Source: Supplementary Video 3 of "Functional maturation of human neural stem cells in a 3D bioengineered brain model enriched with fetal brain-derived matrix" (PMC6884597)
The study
The authors grow human induced neural stem cells, reprogrammed from neonatal foreskin fibroblasts, in ring-shaped porous silk protein scaffolds coated with laminin and filled with collagen I hydrogel. The gel is used alone or with added decellularized fetal or adult pig brain extracellular matrix (ECM). They test how the matrix affects differentiation into neurons and astrocytes and the cells' activity.

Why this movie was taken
It is one of six recordings of spontaneous calcium activity, covering three gel conditions at 3 and 7 months. This one is the unsupplemented construct (collagen I without brain ECM) at 7 months. Cells were loaded with Fluo-4, a dye that is brighter when calcium rises; it is not specific to one cell type. Single greyscale panel, Keyence BZ-X700 microscope, 37 °C, no stimulus described. Recorded at 20 frames per s, 500 frames (about 25 s), shown at 50 frames per s; some frames in the file are repeats. No scale bar or printed clock.

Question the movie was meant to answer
Is there spontaneous calcium activity in this culture, and if so, in which cells, how often, and is it coordinated between cells?

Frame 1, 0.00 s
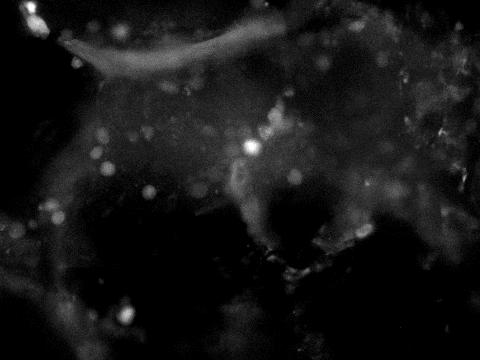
The culture is a seven-month-old human neural tissue: induced neural stem cells, and the neurons and astrocytes they can form, living in collagen I on a porous silk scaffold without brain ECM. The scattered round bodies are probably cell somata, some single and some in short chains or clusters. The broad, smooth bands and sheets around dark spaces are probably silk pore walls, which can autofluoresce or take up dye, perhaps with cells coating them; thin neurites cannot be resolved.

In neurons generally, action potentials open voltage-gated calcium channels, so Fluo-4 brightens within tens of milliseconds and fades over a second or so as pumps and exchangers clear the calcium. Astrocytes typically release calcium from the endoplasmic reticulum, giving rises lasting seconds. With no stimulus described, any transient would be spontaneous, and its timing across cells would test for coupling.

At this moment most somata hold a dim, fairly even signal, consistent with low resting calcium, while one soma at the end of a central chain is far brighter than its neighbours. That cell may be caught in a transient, but heavy dye loading, sharper focus or calcium overload in a dying cell would look the same. Only a change over time can establish activity.

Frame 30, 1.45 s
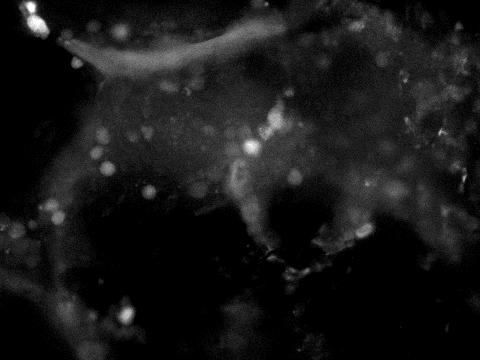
The bright soma at the end of the central chain already shows that it is active: its Fluo-4 signal jumps by about half between 0.20 and 0.35 s, then fades over the next second. The silk band keeps its brightness relative to the rest of the field, so the change belongs to the cell rather than to bleaching or focus. The fast rise fits calcium entry through voltage-gated channels during firing, and the slow fall fits clearance by pumps and exchangers.

Other cells are cycling too, and faster. The fainter soma beneath the far end of the silk band roughly doubles its signal near 0.30 and again near 0.90 s. The elongated cell of the isolated pair beyond the band's other end rises three times, and the next part of the chain two or three times. A soma in the cluster by the lower silk wall stays bright while rippling about every 0.35 s, probably because each new burst arrives before calcium is cleared. The small soma below the band's near tip instead swells gradually over half a second, slow enough to suggest store release or another cell type. These cells keep different intervals, so activity is spontaneous and widespread, with no common beat.

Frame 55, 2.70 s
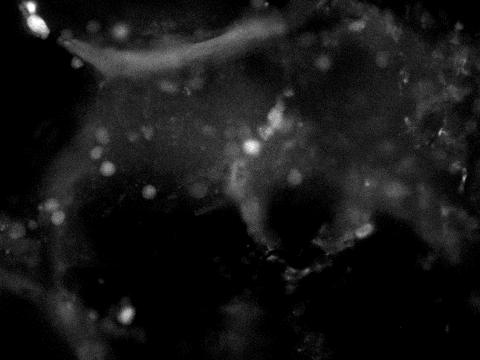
The bright soma at the end of the central chain has a second calcium rise: its Fluo-4 signal jumps within about 0.1 s just after 1.50 s, then falls over about a second to near its starting level, while the silk band stays steady. The abrupt rise and slower decay suggest rapid calcium entry, probably through voltage-gated channels during firing, followed by clearance. This repeat, about 1.3 s after the first, favours a neuron over a slow astrocyte transient, though Fluo-4 cannot identify the cell.

The soma beneath the far end of the silk band rises at 1.90 s, returns to its resting level, and rises again from 2.60 s, so its calcium is cleared fully between events. The next part of the chain probably holds two overlapping cells, a tapered one and a rounder one, because its two halves peak at different moments (near 2.40 s, and near 2.00 and 2.55 s). A dim, elongated profile beside the chain switches on within 0.15 s after 2.05 s, a first calcium rise in a cell or process that had been silent. It follows the end soma by about 0.55 s, too long and too isolated to argue for synaptic drive. The small soma below the band's near tip dims slowly.

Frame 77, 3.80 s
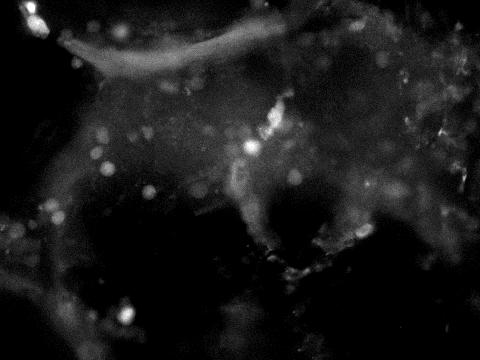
The bright soma at the end of the central chain has a third calcium rise, about 1.2 s after the second. Its Fluo-4 signal jumps just after 2.70 s, then declines through 3.80 s; the rest of the field dims at the jump because the display is rescaled to the brightest cells. This repeated fast rise and slower clearance fits rhythmic neuronal bursting.

The two overlapping cells next along the chain and the elongated profile beside it all rise together at about 3.00 s, within 0.1 s of each other and 0.3 s after the end soma. Shared input or local coupling could do this, but cells with different rhythms must also coincide at times, and the tapered cell (again near 3.65 s) and the rounder cell (near 3.50 s) then separate. The elongated profile falls back over about a second without another rise.

Elsewhere, the soma beneath the band's far end completes another cycle, rising near 3.25 s and decaying to rest. A dim soma close by it, at the band's end, begins a rapid series of brief rises from 3.20 s, and a soma in the lower-wall cluster has its own at 3.15 s. Activity is therefore spread across the culture with mostly separate timing.

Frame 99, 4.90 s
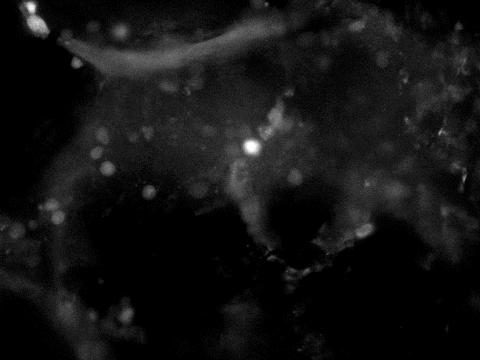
The end soma of the central chain keeps bursting: its Fluo-4 signal jumps just after 3.80 s, decays until 4.85 s, then jumps again. Successive onsets are now about 1.2, 1.1 and 1.05 s apart, a fairly regular rhythm. Each new calcium entry arrives before clearance is complete, which helps explain why this cell never looks dim.

The two overlapping cells next along the chain continue on shorter cycles, the rounder one rising near 3.95 and 4.50 s and the tapered one near 4.25 s, so neither is paired with the end soma's events. A small body between them and the end soma has its first clear rise near 4.4 s.

The bright soma in the cluster near the lower silk wall stops its rapid ripples, about one every 0.3 s until 4.0 s, and loses half its signal by 4.90 s. Its firing has probably stopped, leaving pumps to clear the accumulated calcium. A neighbour in the same cluster brightens at 4.35 s as this one fades, and the small soma below the band's near tip climbs slowly throughout, a different time course from the abrupt neuronal-looking rises. Activity is frequent but not culture-wide in its timing.

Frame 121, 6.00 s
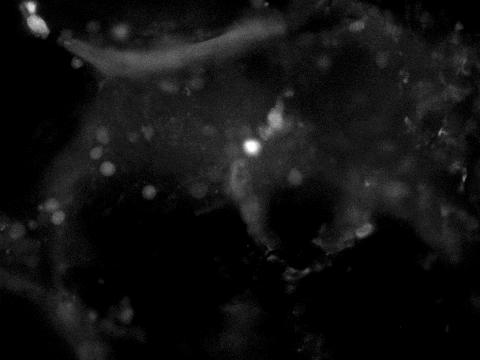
The end soma of the central chain continues its spontaneous rhythm: its Fluo-4 signal decays until 5.95 s, as calcium is presumably cleared, then jumps by 6.00 s. This onset comes 1.1 s after the last, so roughly one event per second fits repeated neuronal bursting.

The two overlapping cells next along the chain rise together near 5.00 s, just after the end soma, which makes an unusually large joint peak. They then part: the rounder cell rises again near 5.45 and 5.95 s, about every half second, and the tapered cell near 5.65 s. Drifting in and out of step like this is what two independent rhythms would do, so the alignment near 5 s is weak evidence for coupling. Part of every dimming seen as the end soma jumps is rescaling of the display.

The small soma below the band's near tip loses its signal over about a second, as slowly as it gained it. The lower-wall soma keeps clearing calcium, with only one small rise near 5.15 s. The elongated profile beside the chain stays silent, so silence and regular cycling coexist in neighbouring cells.

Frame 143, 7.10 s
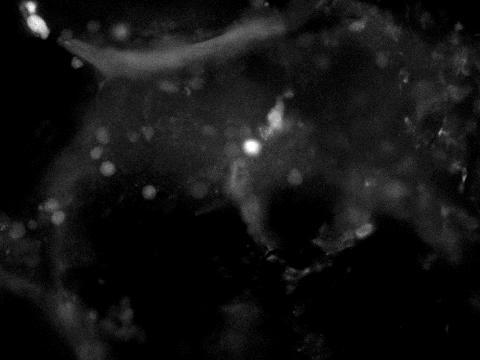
The end soma keeps its spontaneous rhythm, probably through repeated bursts of firing that load calcium faster than pumps can clear it: its Fluo-4 signal fades gradually from 6.00 s, then jumps by 7.10 s, again about 1.1 s after the last onset.

The two overlapping cells next along the chain each keep their own cycle. The tapered cell rises near 6.25 s and the rounder one near 6.45 s, which together look like one prolonged peak, and both rise again near 6.90 s, just before the end soma. Their lag relative to the end soma changes from cycle to cycle, which weakens any one-way relay.

The small soma below the band's near tip climbs slowly again, peaks near 6.8 s and starts to fall, its fourth gradual swell. Rises lasting half a second or more suggest slower calcium handling than in the bursting cells, perhaps store release in a glial or immature cell. The soma beneath the band's far end completes another brief event at 6.55 s and begins a new one at 7.10 s, so its fading between them is only part of a steady cycle.

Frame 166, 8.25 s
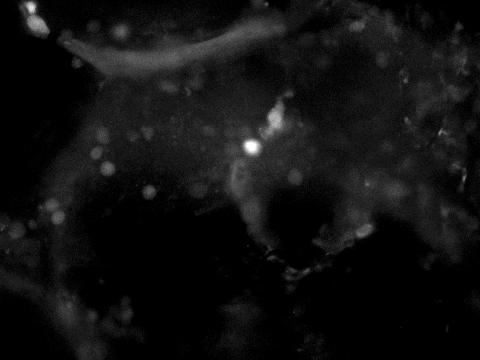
The end soma of the central chain keeps its spontaneous rhythm: its Fluo-4 signal declines from 7.15 to 8.20 s, then jumps by 8.25 s, 1.15 s after the last onset. Several cycles of fast rise and slow fall near this spacing fit periodic neuronal bursting followed by calcium clearance.

The two overlapping cells beside it run on different schedules. The rounder cell rises near 7.35 and 7.75 s and the tapered one near 7.55 s, all while the end soma is still declining; then all three rise together at 8.20 s. The rounder cell's interval has shortened to about 0.4 s, while the tapered cell stays near 0.65 s. A single shared onset among several unshared ones is what independent rhythms would produce by chance, so coupling is loose at most.

The small soma below the band's near tip falls to a low level by 8.2 s, ending its last slow swell. A soma in the lower-wall cluster clears a single rise that began at 7.05 s.

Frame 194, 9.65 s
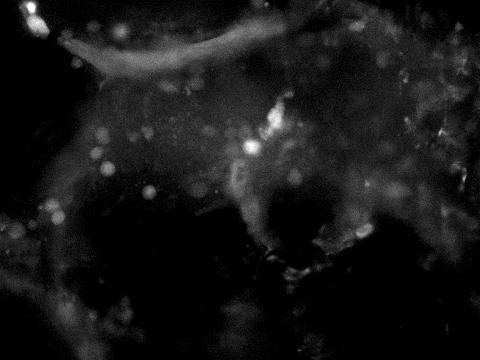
The end soma of the central chain misses its expected beat. Its Fluo-4 signal declines all the way to 9.65 s, 1.45 s after its last onset, where earlier intervals were about 1.05 to 1.3 s. Calcium clearance continues while the next burst is delayed, so this rhythm is variable rather than clock-like.

The two overlapping cells next to it keep cycling through that pause. The rounder one rises near 8.65, 9.05 and 9.45 s and the tapered one near 8.85 and 9.50 s, so neither needs the end soma to fire; their own excitability or another input must set the pace.

The elongated profile beside the chain switches on again after about six seconds near rest, its signal jumping by half within about 0.1 s of 9.20 s and decaying through 9.65 s. So fast a rise fits neuronal calcium entry in a cell or process. No end-soma burst comes just before it, which weakens the earlier case for coupling between these two. The soma beneath the band's far end and the elongated cell of the isolated pair keep their cycles of about 0.7 s.

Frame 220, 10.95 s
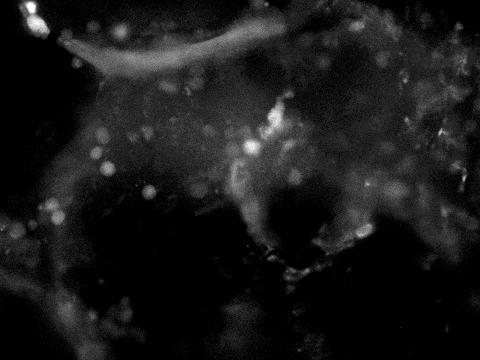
The end soma of the central chain fires its delayed burst: its Fluo-4 signal jumps within about 0.1 s after 9.65 s, 1.45 s after the last onset, then declines through 10.95 s as calcium is presumably cleared. The rhythm resumes at a longer interval, so its burst trigger is probably variable.

The tapered cell next along the chain holds its cycle of about 0.65 s (onsets near 10.10 and 10.80 s), while the rounder cell overlapping it rises every 0.4 s or so (near 9.85, 10.25 and 10.70 s). Neither follows the end soma, which supports separate rhythms in cells that lie side by side.

The elongated profile beside the chain now fires repeatedly, with sharp rises near 10.00 and 10.75 s, about 0.8 s apart. Its calcium is only partly cleared before each new rise, so it looks continuously clearer than it did at rest. Only the first follows the end soma's burst, so coupling between these two remains unproven. The soma beneath the band's far end rises at 9.80 and 10.60 s, again on its own schedule.

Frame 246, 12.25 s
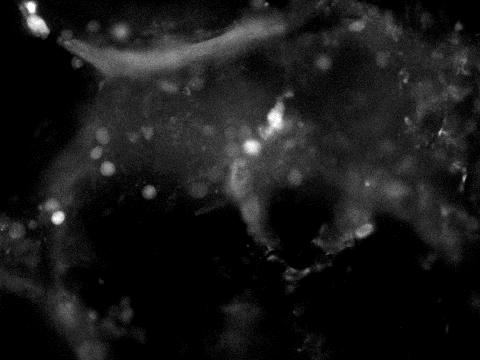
A previously quiet soma on the wall bordering the large dark space now has a spontaneous calcium rise: its Fluo-4 signal more than doubles within 0.1 s after 11.55 s, then decays steadily through 12.25 s while remaining well above rest. The soma touching it barely changes. The fast onset suggests neuronal firing with calcium entry, and the neighbour's silence argues against a local wave through adjoining cells.

The central chain's end soma bursts again just after 11.00 s, 1.35 s after its last onset, then decays. The tapered cell next to it rises near 11.45 and 12.05 s and the rounder one about every 0.35 s, further support for separate rhythms. The elongated profile fires at 11.45 s, decays, and starts a new rise at 12.25 s, keeping its interval of about 0.8 s.

The soma beneath the band's far end rises near 11.40 and 12.20 s as part of its steady cycle, so its near-coincidence with the wall soma is probably chance. The dim soma at the band's end gives three brief rises between 11.1 and 11.9 s. One more cell has joined, without culture-wide synchrony.

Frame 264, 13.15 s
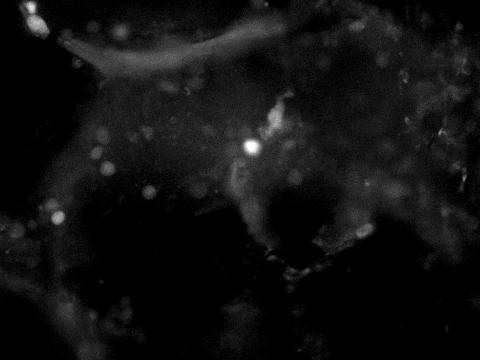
The end soma of the central chain bursts twice in fairly quick succession: its Fluo-4 signal jumps just after 12.25 s, declines, then jumps again from 13.10 s, before clearance is complete. The gap of about 0.85 s is its shortest so far, but several unrelated cells also seem to speed up here by 0.1 to 0.2 s, so uneven frame timing probably exaggerates it.

The two overlapping cells next to it keep their own cycles, the rounder one rising near 12.55 and 12.90 s and the tapered one near 12.70 and 13.10 s. The elongated profile fires with the end soma's first burst near 12.25 s and slightly ahead of its second, near 13.00 s. Two near-coincidences keep shared input possible, but its earlier events had no such partner.

The wall soma decays until 12.50 s, rises again within about 0.1 s, then fades. Its repeated fast rise, about 0.95 s after the first, strengthens the case for neuronal firing over a single store release, and the soma touching it again does not respond.

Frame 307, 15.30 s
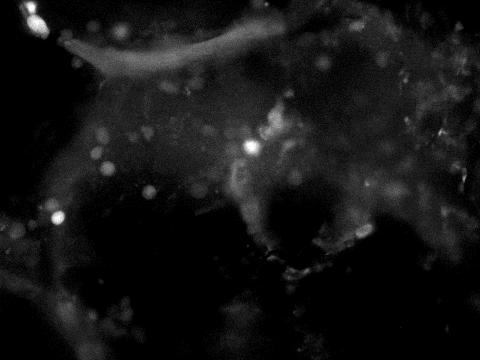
The end soma of the central chain leaves its longest pause yet, then bursts again. Its Fluo-4 signal falls from its burst near 13.15 s to its usual trough by 14.60 s, jumps from 14.70 s and declines by 15.30 s. The interval is about 1.6 s, although other cells' cycles also look stretched here, so uneven frame timing probably accounts for 0.1 s or so of it.

The wall soma is not held high but fires repeatedly, with sharp rises near 13.20, 14.50 and 15.30 s. Between them it loses much of its signal without reaching its original resting level, so repeated calcium entry outpacing clearance explains its raised level better than one slow release from internal stores. Its touching neighbour changes little.

The elongated profile beside the chain rises near 13.90 and 15.00 s, one of them during the end soma's pause, so it does not depend on that cell. The soma beneath the band's far end rises near 13.40, 14.30 and 15.20 s. The two overlapping chain cells also continue, the tapered one about every 0.8 s and the rounder about every 0.4 s. Most of these rhythms remain separate.

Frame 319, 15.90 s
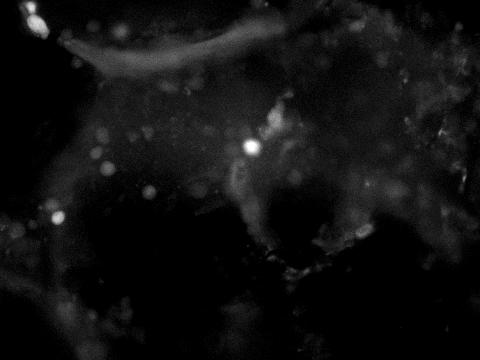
The end soma of the central chain bursts again after about 1.15 s, back within its usual range of intervals. Its Fluo-4 signal declines through 15.80 s, then jumps by 15.90 s even as the rest of the field is dimmed by display rescaling. A rise completed within about 0.1 s fits voltage-gated calcium entry during firing better than slow store release.

The elongated profile beside the chain rises at the same moment, near 15.85 s. That could mean a shared input or that it belongs to the same cell, but its previous rises did not match the end soma, so a separate cell in brief step is more likely.

The two overlapping chain cells rise near 15.45 s, and the rounder one again near 15.80 s but now more weakly than before, as if its calcium entry per burst is declining. The wall soma, which had just risen near 15.30 s, decays through 15.90 s as calcium is presumably cleared, and the soma beneath the band's far end clears one event and starts another near 15.90 s. Activity remains loosely coordinated at most.

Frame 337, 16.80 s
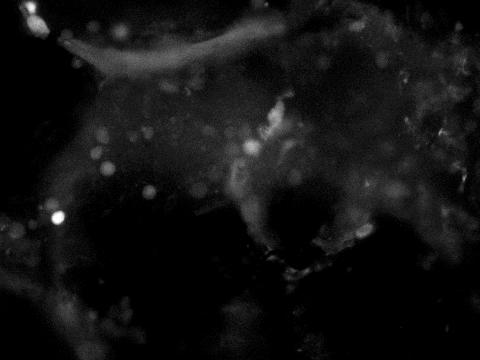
The rounder of the two overlapping chain cells falls silent. After 16 seconds of rises that had quickened from roughly every 0.55 s to every 0.35 to 0.4 s, its peaks shrink near 16.20 and 16.55 s and have almost gone by 16.80 s. Its calcium settles low instead of staying raised, so firing has probably stopped; sodium-channel inactivation after fast firing, inhibition or light damage could all do this. The tapered cell overlapping it carries on, rising near 16.25 and 16.75 s, which confirms that two cells share this position.

The wall soma fires again between 16.10 and 16.20 s and once more near 16.75 s, while the soma touching it barely changes. With bursts now about 0.65 to 0.8 s apart, its calcium never clears fully, which explains its raised signal at least as well as a slow store release.

The central chain's end soma only clears calcium, its signal falling for 0.9 s with no new onset, so the wall soma's bursts are not tied to it. The elongated profile begins another rise near 16.75 s, late in that decay, further evidence that it is a separate cell.

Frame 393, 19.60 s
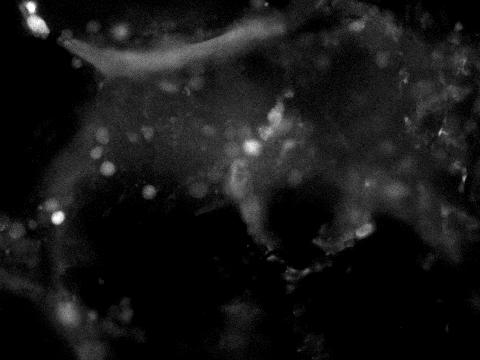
A large, blurred soma on the lower silk wall, quiet until now, has a spontaneous calcium rise: its Fluo-4 signal climbs by more than half within about 0.1 s of 17.35 s, holds a plateau for over a second and is still raised at 19.60 s. The abrupt onset suggests calcium entry through channels, while the long plateau needs continued entry, store release or weak clearance. Neither a neuron firing steadily nor an astrocyte can be excluded.

The central chain's end soma resumes bursting, with onsets near 16.95 and 18.45 s, each followed by about a second of decay as calcium is presumably cleared. The tapered cell beside it now cycles alone about every 0.75 s. The elongated profile fires near 17.55, 18.50 and 19.25 s; the second nearly coincides with the end soma, the others do not.

The wall soma settles into a steady rhythm, bursting about every 0.65 s from 18.3 s on, with calcium falling only part of the way between. A soma in the lower-wall cluster has a single new rise near 18.05 s, and the soma beneath the band's far end keeps rising every 0.6 to 0.85 s. More cells are active, yet without a common beat.

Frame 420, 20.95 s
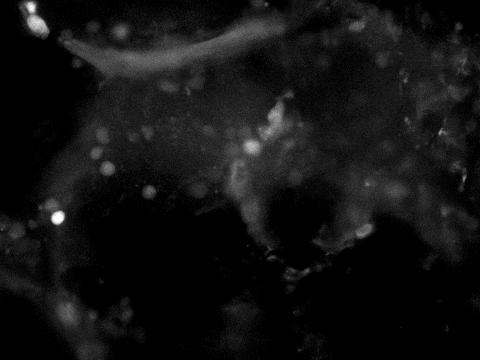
The central chain's end soma fires again, probably another burst that opens voltage-gated calcium channels: its Fluo-4 signal jumps between 19.65 and 19.75 s, then decays steadily through 20.95 s to a level lower than any earlier trough but one or two. This onset follows the last by about 1.2 s, within the cell's usual range.

The tapered cell next to it rises near 19.90 and 20.65 s, about 0.75 s apart, the second while the end soma is only clearing calcium, so these neighbours keep different rhythms.

The elongated profile fires near 20.05 s and again near 20.95 s. The first follows the end soma's burst by 0.4 s and the second follows nothing in that cell, so coupling between them remains doubtful.

The wall soma bursts near 19.60, 20.25 and 20.90 s, a steady interval of about 0.65 s in which new entry keeps cutting clearance short. The blurred soma on the lower wall fades slowly and smoothly from its plateau, showing no separate bursts, so its calcium is cleared far more slowly than in the bursting cells.

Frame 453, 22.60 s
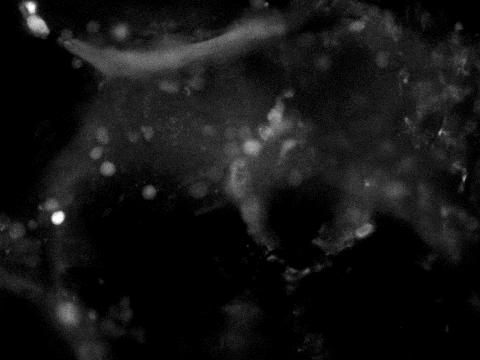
The central chain's end soma stops bursting. Its Fluo-4 signal keeps falling smoothly from 20.95 to 22.60 s with no new jump, to well below any earlier trough, so almost three seconds have passed since its last burst, near 19.65 s. Clearance has at last had time to bring calcium down, and this shows how much of its earlier brightness came from incomplete recovery between bursts.

The blurred soma on the lower wall has a second spontaneous calcium rise: its signal falls until 22.10 s, climbs within about 0.15 s and holds a plateau at 22.60 s. An onset as abrupt as the first, again followed by a plateau, suggests channel opening with sustained entry or release, but does not identify the cell.

The tapered chain cell rises near 21.40 and 22.15 s, and the elongated profile near 20.95, 21.70 and 22.55 s, so both persist without the end soma. The profile's calcium is partly cleared between rises, which makes it look clear throughout. The wall soma quickens to about one burst every 0.55 s, and the soma beneath the band's far end continues its own cycle. No culture-wide event appears.

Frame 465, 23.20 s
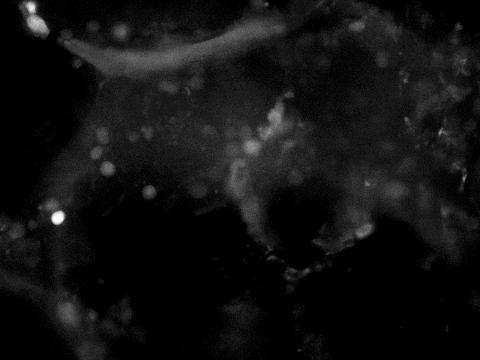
The elongated profile beside the central chain clears the calcium from the burst it began near 22.55 s: its Fluo-4 signal falls through 23.20 s but stays above its original resting level, as it has between its recent bursts. Clearance by pumps and exchangers is the likely cause, and the decay has its own timing, which further supports a cell distinct from the end soma.

The tapered chain cell rises by 22.85 to 23.00 s, 0.7 s after its previous onset, so its cycle continues. The end soma shows no new burst and is close to its lowest level, 3.5 s after its last onset; the tapered cell's rises evidently do not trigger it.

The blurred soma on the lower wall leaves its plateau and fades within about half a second, so its second rise is much shorter than its first. The wall soma decays and begins another burst near 23.15 s, keeping its calcium raised by repeated entry. No shared event appears.

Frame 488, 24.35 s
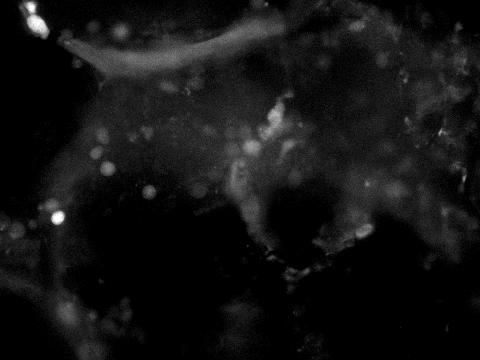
The elongated profile beside the central chain continues its series of bursts. Its Fluo-4 signal jumps from 23.25 s, falls back, then jumps again from 24.20 s. Rises within 0.2 s, about 0.95 s apart, fit neuronal calcium entry better than slow astrocyte store release.

The end soma shows no burst, extending its silence to more than 4.5 s. It therefore cannot be driving the profile, which argues against one-way coupling between them. The tapered chain cell rises near 23.55 and 24.20 s, keeping its short cycle; only its second rise matches the elongated cell, so that overlap could be chance.

The blurred soma on the lower wall changes its behaviour: after its plateau has faded, it gives small, distinct rises near 23.65 and 24.10 s. Brief repeated peaks in the same cell make neuronal firing more likely there, with the earlier plateaus perhaps reflecting faster firing or a sustained depolarization. The wall soma bursts about every 0.6 s. Activity is still spontaneous and without a shared beat.

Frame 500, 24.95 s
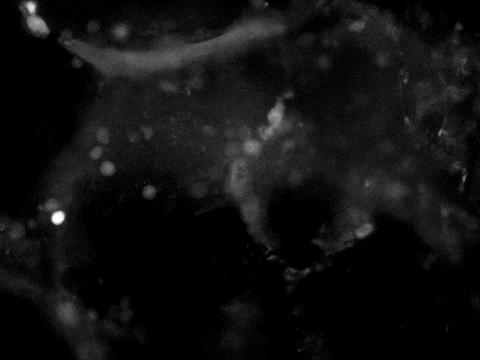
The elongated profile beside the central chain clears the calcium from its last burst: its Fluo-4 signal falls through 24.95 s but remains above its original resting level. The soma beneath the band's far end meanwhile rises sharply from 24.70 s, so new calcium enters one cell while the other recovers. The elongated cell of the isolated pair also dims after a burst near 24.20 s. The tapered chain cell rises again near 24.80 s, the wall soma begins another burst at 24.90 s, and the blurred lower-wall soma gives small rises near 24.50 and 24.90 s. The end soma stays silent, its signal flat at its lowest level 5.3 s after its last onset.

Overall, this seven-month culture is spontaneously active in at least fifteen cells. Several keep steady rhythms from start to finish, at intervals from about 0.7 to 1.3 s depending on the cell, while others switch on, fall silent or fire in brief series. Neighbours overlap at times without keeping a fixed order, and no culture-wide synchrony is visible.

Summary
This seven-month culture contains frequent, self-generated calcium activity in at least fifteen cells. In most of them Fluo-4 rises within about 0.1 s and falls over about a second, probably because firing opens voltage-gated calcium channels and pumps then clear the calcium. The end soma of the central chain bursts 17 times between 0.2 and 19.65 s, about every 1.2 s (0.85 to 1.6 s), then is silent for 5.3 s while its signal decays with a time constant near 0.75 s. Two overlapping cells lie next to it: a tapered one that cycles about every 0.7 s throughout, and a rounder one that quickens from about 0.55 to below 0.4 s, then fades out by 16.8 s. The elongated profile beside the chain fires twice near 2 and 3 s, then about every 0.85 s from 9.2 s on. The wall soma switches on at 11.55 s and speeds up to one burst every 0.55 to 0.65 s. The soma beneath the band's far end and the elongated cell of the isolated pair each cycle about every 0.7 s from start to end, and two dim bodies toward the opposite margin of the tissue about every 0.95 and 1.3 s. Other time courses occur too: a lower-wall soma ripples every 0.3 s until 4 s and then fades, a blurred soma shows plateaus from 17.35 and 22.1 s, and the soma below the band's near tip swells slowly until 8 s. Many other somata and the silk change little.

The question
Spontaneous activity is clear, since no stimulus is described and single cells change against a steady field: the end soma at 1.5 s, the wall soma at 11.55 s. Rates are cell-specific, from one event every 0.3 s to a few per recording. The activity is not visibly coordinated: the rhythmic cells compared drift through each other's cycles, without a consistent order or phase, and overlaps such as that near 3 s do not repeat reliably. Weak coupling is not excluded. Fast rises and intervals near one second favour neurons, but Fluo-4 cannot identify them. In one other human stem-cell-derived culture, both neuronal and astrocytic events were about a minute or more apart, and the astrocytes were the more regular [PMC3342170], so regularity alone is not a neuronal signature. The display is rescaled to the brightest cells, so whole-field dimming is not biological, and repeated frames make single intervals uncertain by 0.1 to 0.2 s.

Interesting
1. Neighbouring cells keep different, often steady rhythms for up to 25 s. They may be intrinsically pacing cells with little coupling, or may receive different inputs. I am confident of the difference, not its cause. Paired patch recording, with synaptic and then gap-junction blockers, would test this.

2. Cells change state abruptly. The wall soma goes from silence to bursts in 0.1 s and then speeds up, its calcium never fully clearing, while its touching neighbour barely changes. Repeated firing explains this better than a single store release, but damage is possible. Tetrodotoxin, L-type channel block, store depletion, a viability dye and longer recording would separate these.

3. Two adjoining chain cells fall silent, the rounder one by 16.8 s after speeding up and shrinking, the end soma after 19.65 s without shrinking beforehand. Depolarization block could fit the first better than the second; inhibition, phototoxicity or a long pause could fit either. I am confident of both silences, but not that they are linked. Longer recordings at varied light doses, with voltage recording and GABA-A receptor block, would help.

